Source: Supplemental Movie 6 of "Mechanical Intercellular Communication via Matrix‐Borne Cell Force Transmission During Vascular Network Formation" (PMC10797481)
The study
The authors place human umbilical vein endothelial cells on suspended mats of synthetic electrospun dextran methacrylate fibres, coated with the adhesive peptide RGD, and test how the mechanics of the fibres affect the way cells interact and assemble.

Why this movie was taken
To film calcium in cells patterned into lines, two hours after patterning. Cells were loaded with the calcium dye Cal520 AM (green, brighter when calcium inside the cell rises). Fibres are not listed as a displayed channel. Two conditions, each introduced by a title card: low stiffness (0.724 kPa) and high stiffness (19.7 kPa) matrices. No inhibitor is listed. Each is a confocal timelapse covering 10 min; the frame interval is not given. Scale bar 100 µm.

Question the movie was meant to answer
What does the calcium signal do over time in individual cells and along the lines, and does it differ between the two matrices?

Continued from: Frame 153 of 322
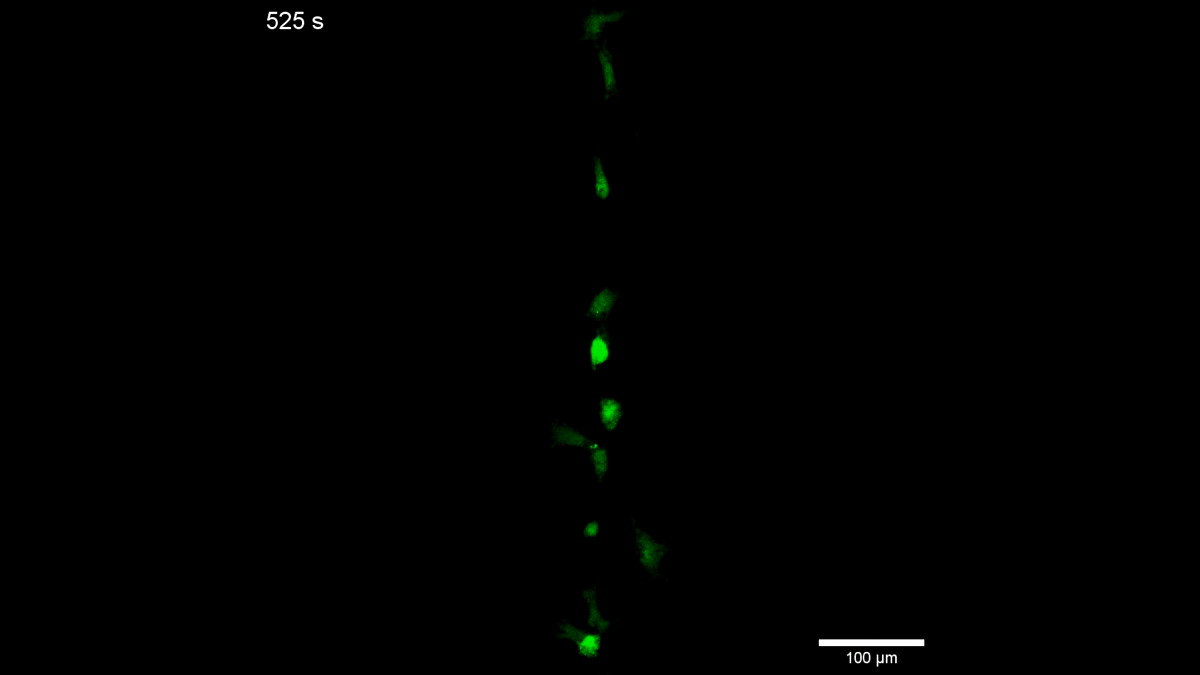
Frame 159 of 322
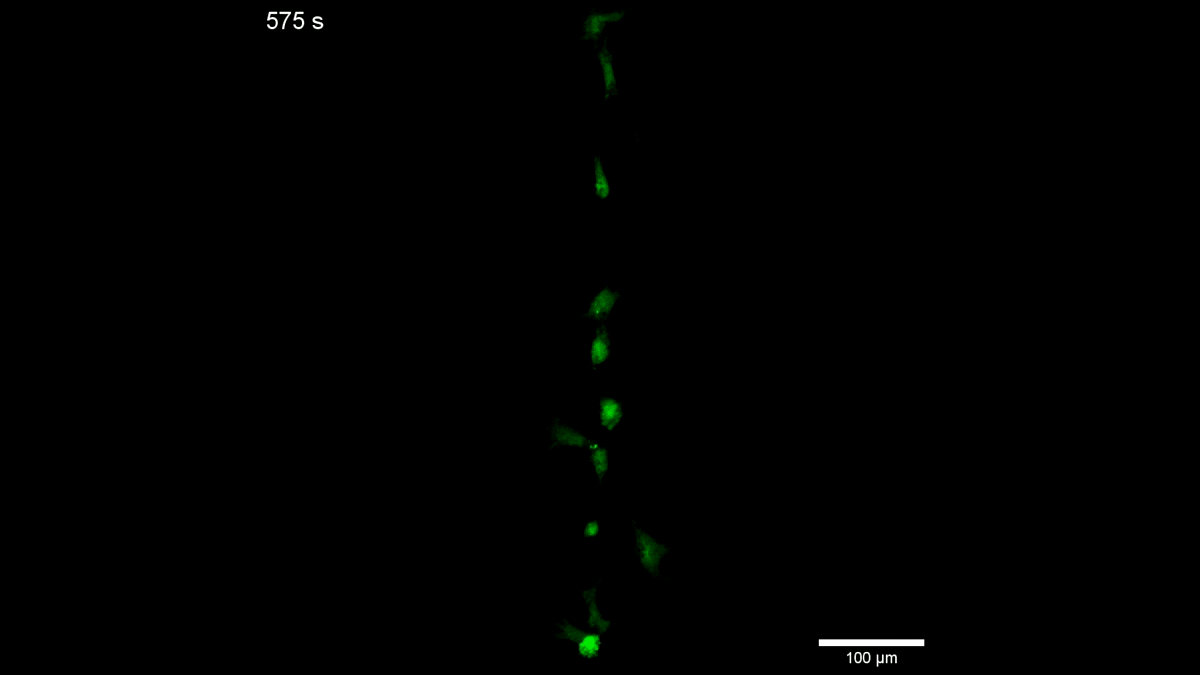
The upper midline cell is clearing its calcium load. Cal520 is near its peak at 525–530 s, drops clearly by 540 s and then falls more slowly to a moderate level by 575 s. A steep, then slowing decline fits SERCA pumping calcium back into the ER and PMCA exporting it, both slowing as calcium falls, though the brightest frames may be clipped. The lower neighbour stays moderately raised and neither fires nor falls in step, so this transient did not visibly recruit it. The clearing cell's body keeps nearly the same size as calcium drops, so contraction and relaxation are not evident.

The compact cell in the lowest cluster behaves differently: instead of recovering, it takes a second step up, from about 2.6 to 3.5 times its resting level between 515 and 560 s, and has barely eased by 575 s. A second step on top of a plateau suggests renewed store release or growing store-operated or stretch-activated entry; its lumpy edge, which could be blebbing, leaves poor health possible. Its touching neighbours remain dim.

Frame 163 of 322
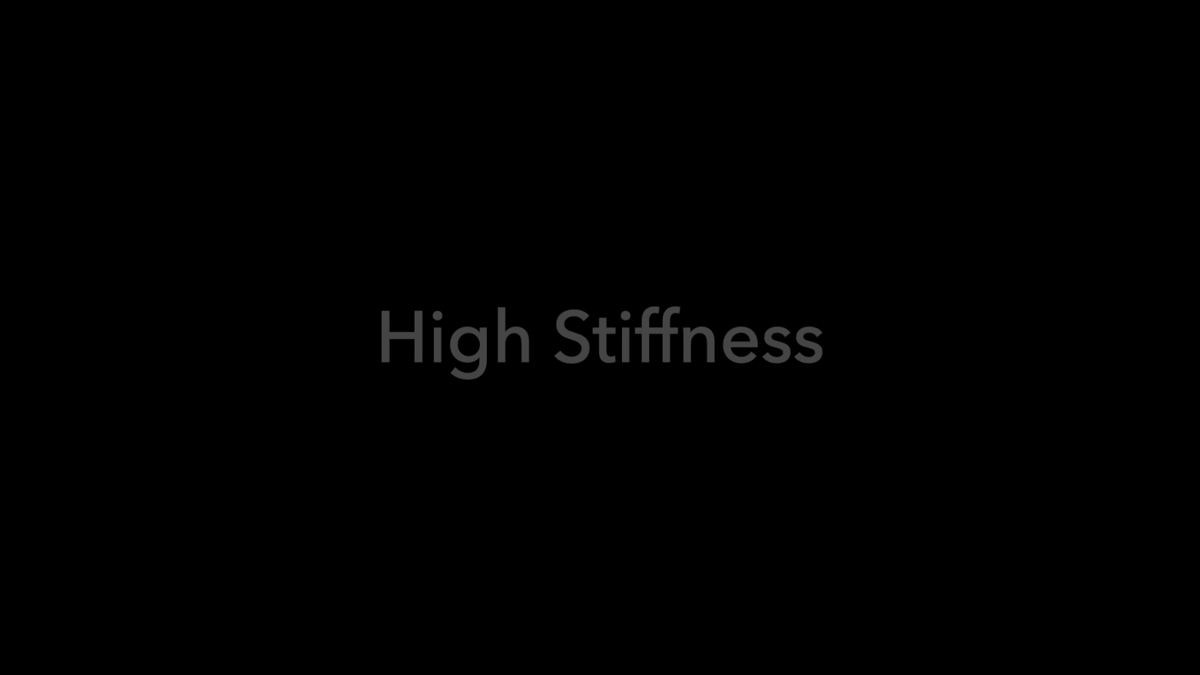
The soft-fibre recording ends with its cells still on largely separate calcium schedules. The compact cell in the lowest cluster, raised since 475 s, finally clears: its Cal520 signal slips by 580 s and is much lower by 590 s, leaving a bright core. Its high calcium was therefore not permanent. The decline probably reflects pumping by SERCA and PMCA outpacing a fading influx, and makes irreversible calcium overload less likely, although dye leaking from a damaged cell could also dim it. The touching neighbours stay dim, and the two midline cells hold moderate levels without a new surge.

Over these 10 minutes on the soft matrix, six of about 13 cells fired, most of them more than once. Only the upper midline cell and the one abutting its top repeatedly rose close together, and no ordered wave along the line was evident. The high-stiffness card now replaces the cells, so calcium on 19.7 kPa fibres is still unknown. The useful comparison will be how many cells fire, how often, and whether neighbours fire together.

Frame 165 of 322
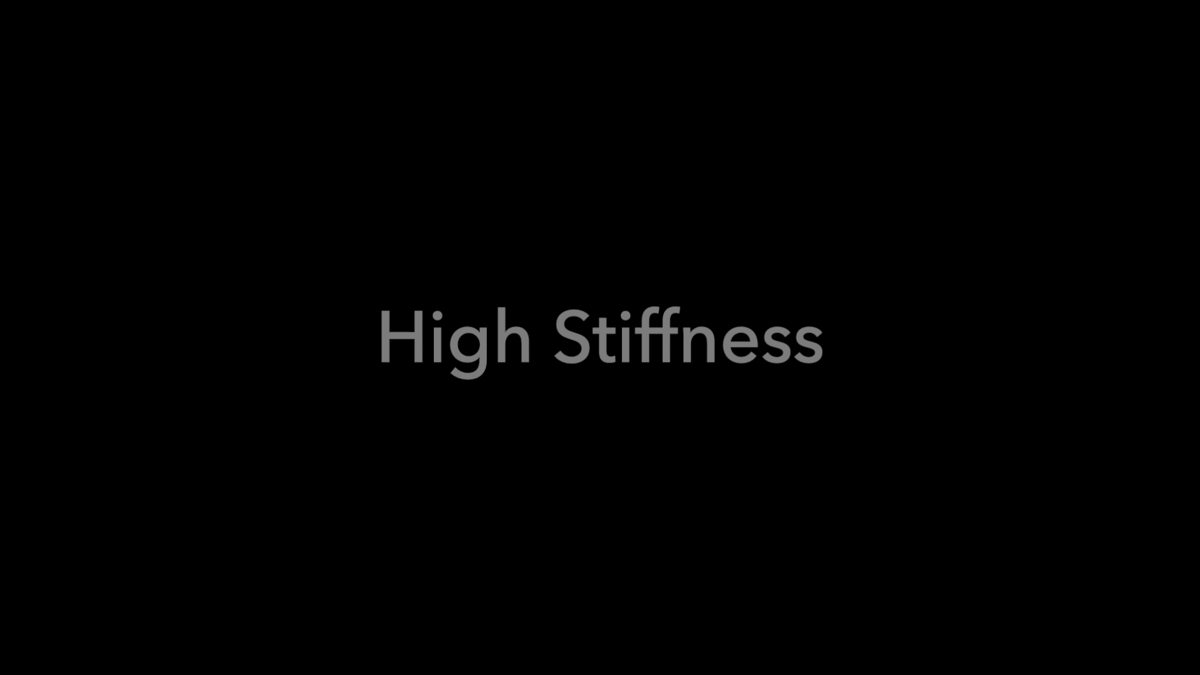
The endothelial cells on the stiff 19.7 kPa fibres are not yet in view, so their calcium is unknown: the high-stiffness card is still fading in, with no Cal520 signal around it.

What the stiff matrix should do is not obvious in advance. If tugs carried through moving fibres trigger firing, cells here should fire less, or less often in step with neighbours. But stiff substrates also tend to raise a cell's own integrin and actomyosin tension, which in other work can open Piezo1 or TRPV4, so solo firing could persist or even increase. Solo firing was also the main pattern on the soft fibres, so a difference in coupling would have to show as neighbours firing in step on one matrix and not the other, beyond a change in how many cells fire.

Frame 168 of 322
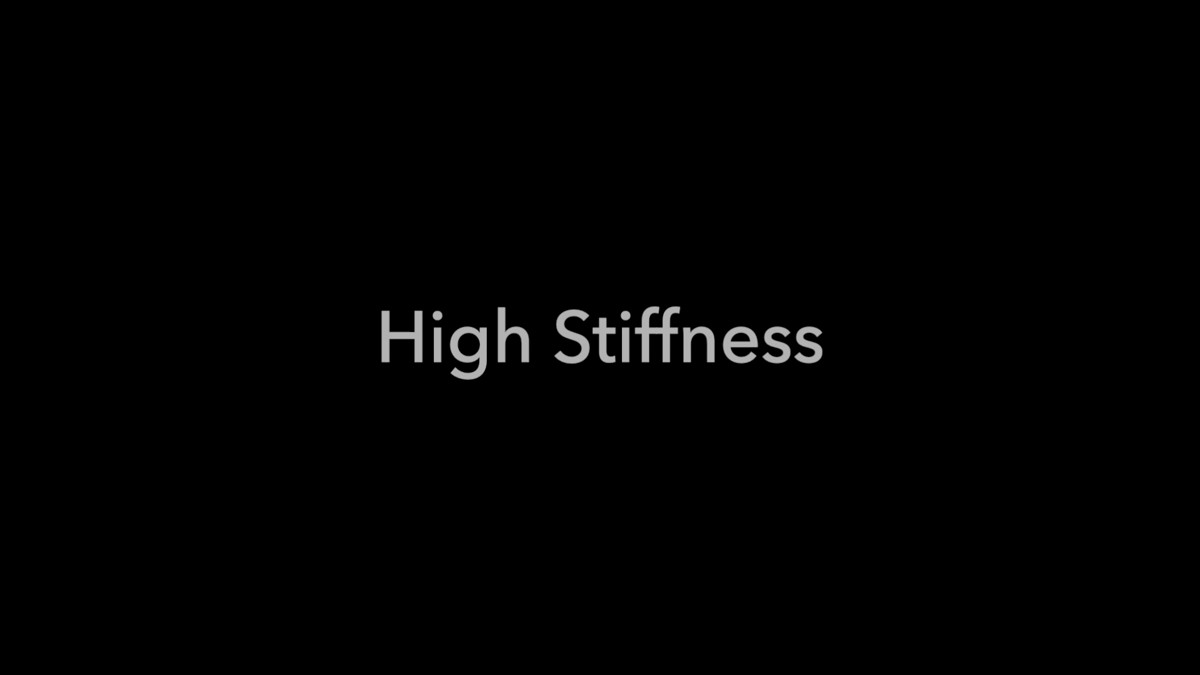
The endothelial cells on the stiff 19.7 kPa fibres are still out of view, so their calcium remains unknown. Only the high-stiffness card is brightening, with no Cal520 signal around it, and this interval is neither a quiet period nor part of the second 10-minute recording.

When these cells appear, their overall brightness should not be compared directly with that of the soft-fibre cells. Cal520 intensity depends on dye loading, cell thickness and display settings, and any of these may differ between the two recordings. Stiff fibres could also alter spreading, and a flatter cell would look dimmer at the same calcium level. The fairer comparison is each cell against its own baseline: whether it rises, how long it takes to recover, and whether it fires again.

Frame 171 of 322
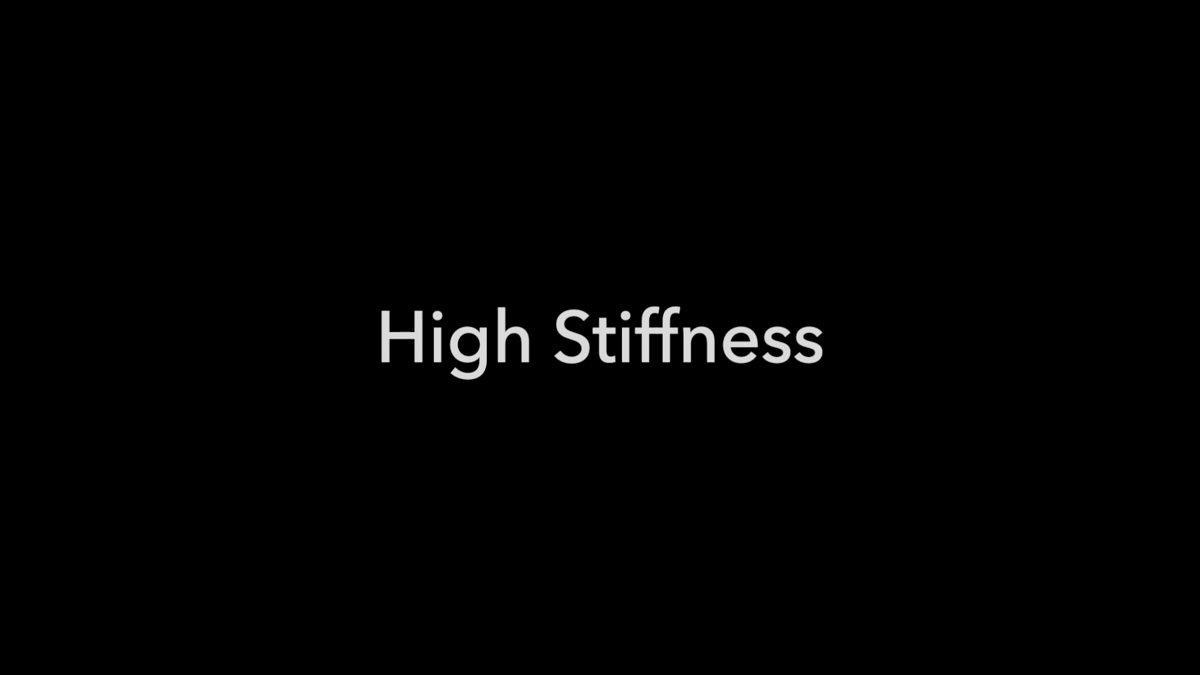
The endothelial cells on the stiff 19.7 kPa fibres have still not come into view, so nothing can yet be said about their calcium. The high-stiffness card is close to full brightness, with no Cal520 signal around it, and this interval lies outside the second 10-minute recording.

One limit on the coming comparison is worth setting now. On the soft fibres six of about 13 cells fired in a single line, and some of those cells were separated by wide gaps. If the stiff-fibre line holds more cells, or packs them closer together, gap junctions and released ATP would have an easier path between neighbours whatever the fibres do. A difference in firing could therefore come from cell spacing as much as from stiffness, so contacts between cells need to be checked when the line appears.

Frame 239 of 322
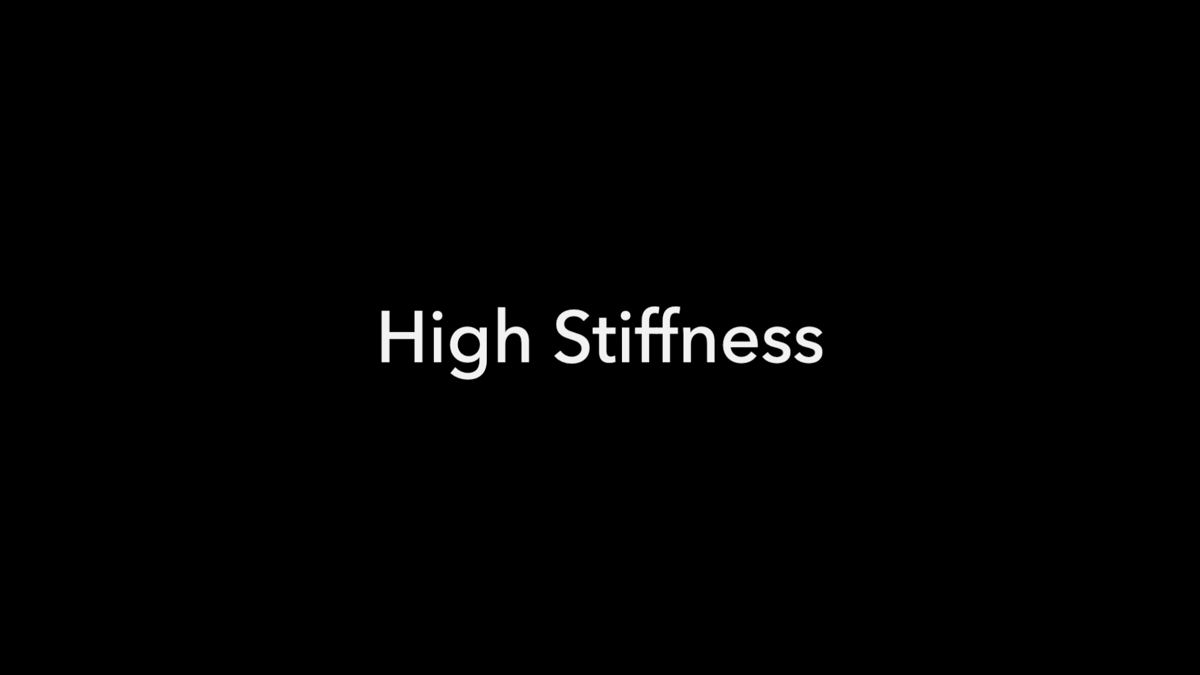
The endothelial cells on the stiff 19.7 kPa fibres are still out of view, so their calcium, spreading and contacts remain unknown. The high-stiffness card reached full brightness and has now dimmed slightly, probably the start of its fade-out, with no Cal520 signal around it. This long stretch is not a quiet period on stiff fibres.

The soft-fibre cells set what to look for next. Their transients rose and cleared over tens of seconds to a few minutes, and several cells fired again after roughly 100–350 s, so a 10-minute recording can hold only a few cycles per cell. With so few events, two neighbours could rise together by chance. Coupling on the stiff fibres would therefore be convincing only if the same neighbours fired together repeatedly, or if firing passed along the line in a consistent order.

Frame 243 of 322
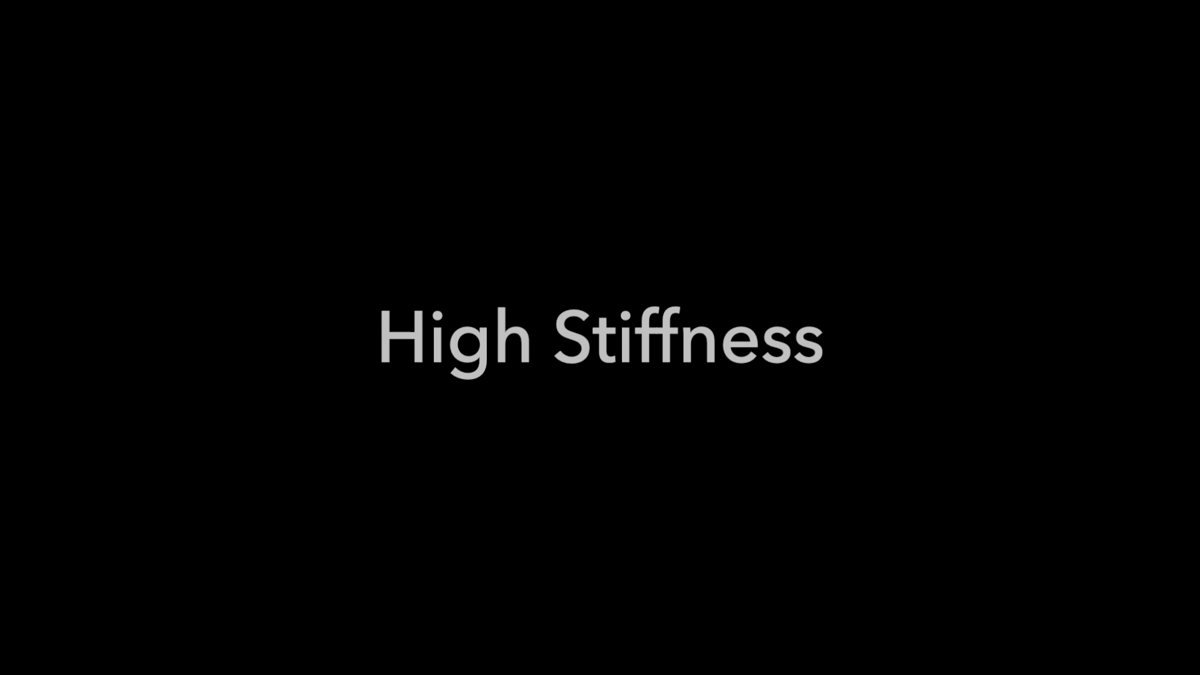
The endothelial cells on the stiff 19.7 kPa fibres have still not come into view, so their calcium remains unknown. The high-stiffness card is now dimming steadily, which confirms that its fade-out had begun, and no Cal520 signal shows through behind it. The dark surround is not evidence that these cells are quiet.

The first cell frame will need the same caution as on the soft fibres, where at least one compact cell began above its later level. A cell that is bright at the start may be caught partway through a transient, so a fall from that level would reveal its earlier rise only indirectly. Each stiff-fibre cell's resting level is better taken from its lowest stable signal across the recording than from its first image.

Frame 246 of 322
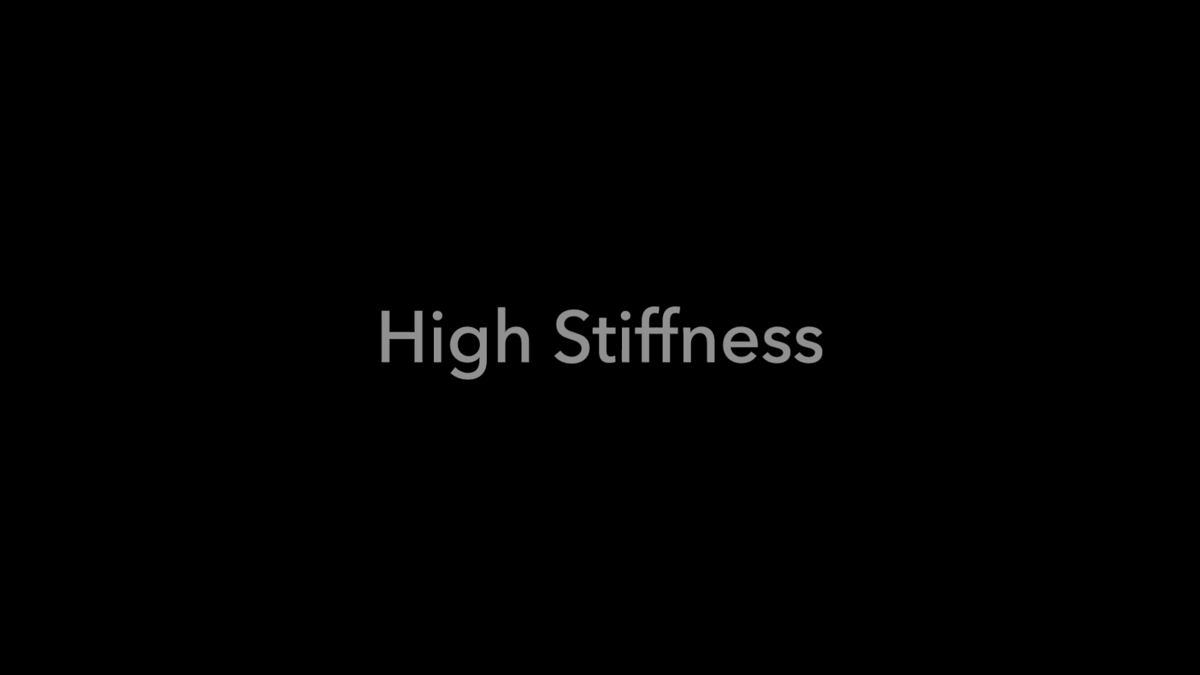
The endothelial cells on the stiff 19.7 kPa fibres remain hidden, so their resting calcium, firing and contacts are still unknown. The high-stiffness card keeps dimming at an even rate with no Cal520 signal emerging around it, so this interval neither supports nor weakens the idea that fibre mechanics set how often cells fire or whether neighbours fire together.

The soft-fibre card went dark before its cells appeared, so the stiff-fibre cells will probably also arrive after a brief black gap. If so, their first fully exposed image can be used for spreading and spacing straight away, whereas calcium activity will need a rise or fall within the same cell.

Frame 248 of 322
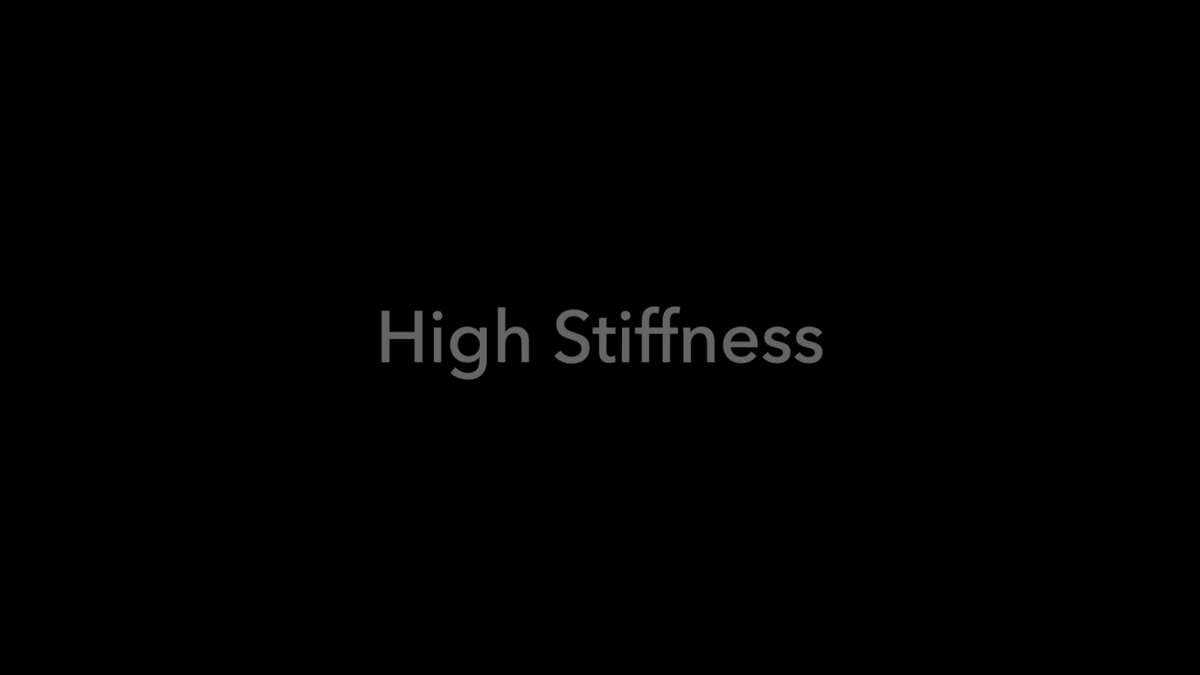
The endothelial cells on the stiff 19.7 kPa fibres are still out of view: the high-stiffness card keeps dimming evenly, with no Cal520 signal emerging around it. Their calcium, spreading and contacts therefore remain unknown, and this interval lies outside the second 10-minute recording, so it neither supports nor weakens an effect of stiffness on firing or on coupling between neighbours.

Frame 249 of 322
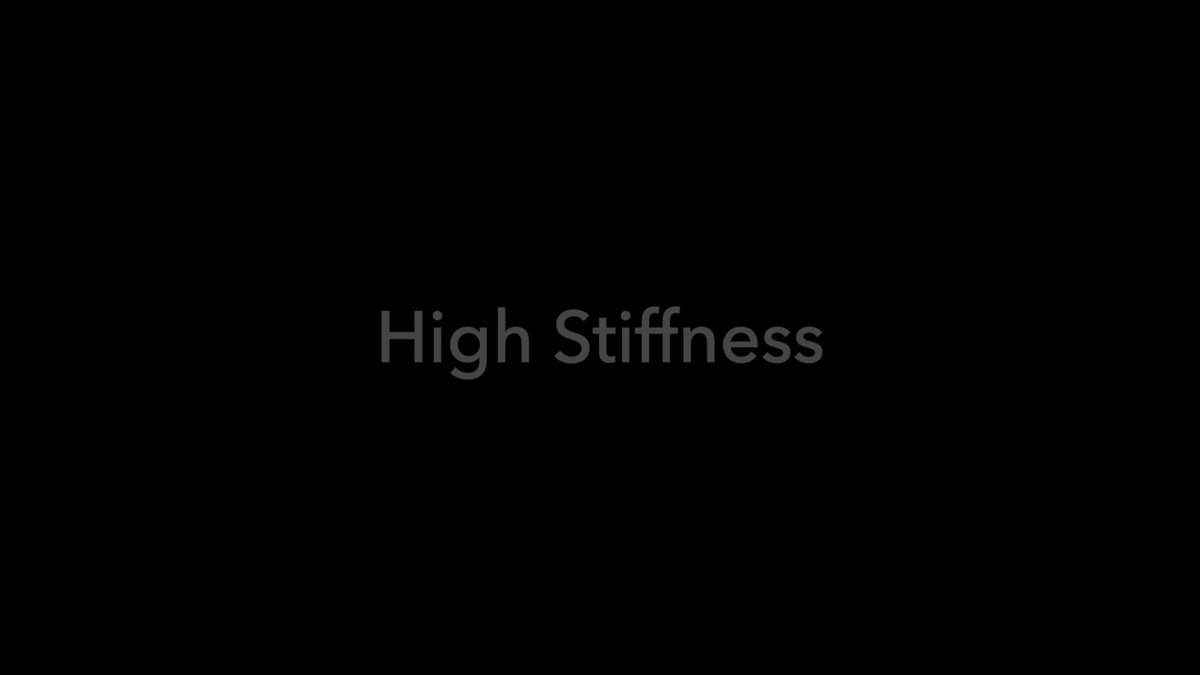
The endothelial cells on the stiff 19.7 kPa fibres have still not come into view, so their calcium, spreading and contacts remain unknown. The high-stiffness card has dimmed by one more step and no Cal520 signal shows around it, so this interval is not part of the second 10-minute recording and says nothing about whether stiffness changes firing or coupling between neighbours.

